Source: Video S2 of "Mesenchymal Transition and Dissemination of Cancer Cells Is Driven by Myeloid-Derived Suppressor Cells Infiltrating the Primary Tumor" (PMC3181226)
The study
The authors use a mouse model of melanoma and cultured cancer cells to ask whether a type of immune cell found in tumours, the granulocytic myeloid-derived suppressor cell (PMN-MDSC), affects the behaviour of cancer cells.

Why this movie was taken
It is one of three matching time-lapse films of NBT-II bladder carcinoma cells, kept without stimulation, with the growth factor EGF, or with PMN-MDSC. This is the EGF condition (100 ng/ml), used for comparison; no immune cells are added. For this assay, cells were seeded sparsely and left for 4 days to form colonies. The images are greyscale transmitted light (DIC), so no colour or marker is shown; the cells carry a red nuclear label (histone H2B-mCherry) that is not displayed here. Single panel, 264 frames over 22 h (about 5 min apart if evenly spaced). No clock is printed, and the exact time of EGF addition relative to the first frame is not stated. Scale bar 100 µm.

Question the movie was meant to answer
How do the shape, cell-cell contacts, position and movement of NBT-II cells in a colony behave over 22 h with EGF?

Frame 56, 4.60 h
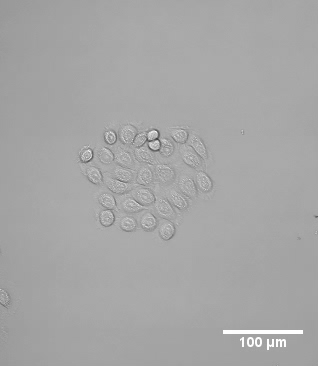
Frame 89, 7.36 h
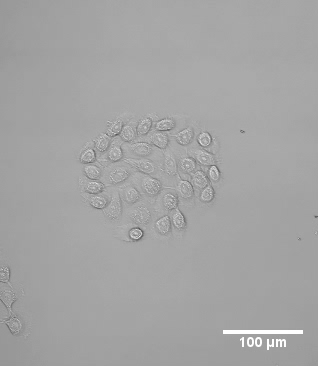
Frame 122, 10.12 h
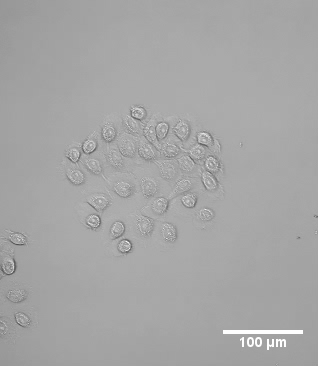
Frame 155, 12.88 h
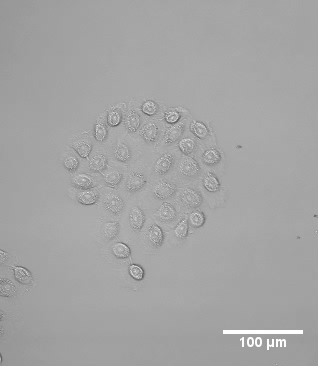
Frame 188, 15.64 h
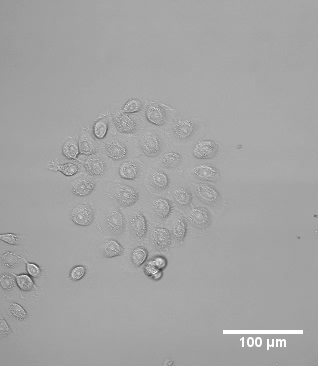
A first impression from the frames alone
The colony turns clockwise for about 16 h, fastest once its cell bodies have separated. Frames: from about 3 h the cells circulate in one direction. The rate peaks near 65° per hour at 10–13 h, with inner and outer cells turning at similar angular rates, then fades by about 19 h. Known: epithelial cells rotate under confinement, and freely expanding T84 colonies also rotate. Unexplained: coordination is strongest after the polygonal shared borders are gone, whereas EGF scattering would be expected to weaken coupling. Inference: thin overlapping lamellae or strands align polarity, so EGF may raise motility before it removes mechanical coupling, giving a rotating intermediate state between cohesive and scattered. Only one colony is shown.

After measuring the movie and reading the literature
One EGF-treated cancer cell colony spins like a disc
In the one EGF film, an island of bladder cancer cells turned clockwise about twice in 16 hours, moving nearly as one disc while visible gaps opened between its cells; the one untreated island barely turned, and the one with added immune cells turned about half a turn in the same direction.

What cannot be tested here comes first: there is one colony per condition, no junction marker and no perturbation. The motion is measured; its cause is not.

EGF is expected to loosen NBT-II colonies. In its one film the colony spins. For about three hours there is no sustained clockwise turning; then inner and outer cells circulate clockwise together, peaking near 69 deg/h at 10.4 h, falling below 15 deg/h by 18.5 h and adding up to 764 degrees over 3-19 h. Tangential speed rises with radius, angular rate is nearly constant out to about 90 um, and mean radial flow is near zero, so it turns almost as a disc. Fixed marks stay put, imposed rotations are recovered within about 7%, and a kymograph shows the same slanted tracks.

The link to separation is weaker. Rotation begins at about 3 h, while cells are largely packed. Its share of motion then rises with the gaps (0.17-0.42 at 3-6 h; 0.51-0.71 at 9-15 h; Spearman 0.80). But gaps outlast it, and in the PMN-MDSC film the same correlation is -0.64, on a poor gap measure. Strands and lamellae span the gaps; whether they transmit alignment, or whether adhesion has fallen, is untested.

The PMN-MDSC colony turns clockwise for about four hours near its speed maximum, net 198 degrees; the unstimulated colony shows only weak turning, net 44. Motility in still-coupled cells is the best reading, at about 0.6. Speed alone is not enough: two of the colonies also move fast at times without turning. The control is larger, so size or chance is a serious rival, and a shared hand in two colonies means little.

The passages found do not mention rotation or quantify EGF. Figure 6B nevertheless plots PMN-MDSC tracks as a clockwise pinwheel, described only as greater speed and displacement. Video S3 gives this pattern at 8-14 h but not clearly at the stated 12-18 h, so the figure may show another colony or clock. Some displacement offered as EMT may be circling.

Free T84 colonies are known to rotate, and EGFR-driven coordination is known in HaCaT sheets, where low calcium lowers order. What remains is one EGF-treated colony rotating with open gaps: a new case of a known kind. Many size-matched colonies with and without EGF, tracked nuclei and a live junction marker would decide it.

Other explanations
1. Colony size, shape or chance rather than EGF: a smaller, rounder colony rotates spontaneously (T84, PMC9943890). For: n = 1 per condition; control larger. Against: onset coincides with the speed rise; the control's early size (70-82 px) overlaps the EGF colony's size during rotation (65-84 px) and it hardly turns. About 0.3.
2. Gap opening itself improves order (less jamming). For: Spearman 0.80 over 0-16 h in the EGF colony. Against: rotation starts before most gaps, gaps outlast it, and in the PMN-MDSC colony the correlation is -0.64 (weak test: contrast). About 0.15 as main cause.
3. Intrinsic chirality. For: 2 of 2 rotating colonies are clockwise, as are the figure 6B tracks (possibly the same colony). Against: two alike has chance 0.5; image orientation unknown; T84 shows both hands equally. About 0.1.
4. Artefact (stage drift, fluid swirl, tracking bias): fixed marks, synthetic rotations and the control argue against it. Below 0.02.
Rivals 1 to 3 can overlap with the best explanation.

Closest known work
Nearest, PMC9943890 (passages opened): freely expanding T84 colonies rotate like a disc. Same: free round colony, persistent direction, low radial speed, edge and core in step. Differs: no growth-factor stimulus in the passages read, no gaps described there, both hands equally likely; it cites reduced rotation when intercellular adhesion is lowered. Left as new: the rotation in an EGF-treated NBT-II colony, with visible gaps, in one film.
PMC6131553 (opened): EGFR signalling is needed for coordinated motion in serum-stimulated HaCaT sheets and EGF alone suffices for sheet motility; low calcium keeps speed but reduces order. Differs: large sheets.
PMC6904747 (opened): collective motion of keratinocyte colonies grown with EGF; cites rotation of keratinocyte pairs. No scattering state.
PMC10392064 (opened): EGF/EGFR raises oral keratinocyte colony motion; no cell or colony rotation found by search.
PMC3628097 (opened): EGF expands or contracts keratinocyte colonies; no rotation found.
PMC4686989, PMC5379206, PMC13290391 (not opened, abstract openings only): rotation model under confinement; HGF straightens MDCK tracks; HB-EGF makes collective motion more coordinated.

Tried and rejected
Blob counting and nearest-neighbour spacing undercounted cells (11 marks for clearly more cells in frame 1), and for what it is worth showed no clear rise in spacing; not used for or against separation. First PIV run gave no output and was rewritten. Inner-ring rates about the mask centroid are unreliable (they reach 100 deg/h at 12 h and turn negative after 16 h); a refitted centre was used. In S1 only 8 of 42 frames gave an acceptable rotation fit. Advected tracks are qualitative: path lengths exceed the paper's (245 v 174 um for S3, 12-18 h) and turning angles wrap. S3 masks and tracks include attached immune cells. Four searches for NBT-II rotation or rotation with scattering or adhesion loss found no direct match; non-open papers could not be searched.

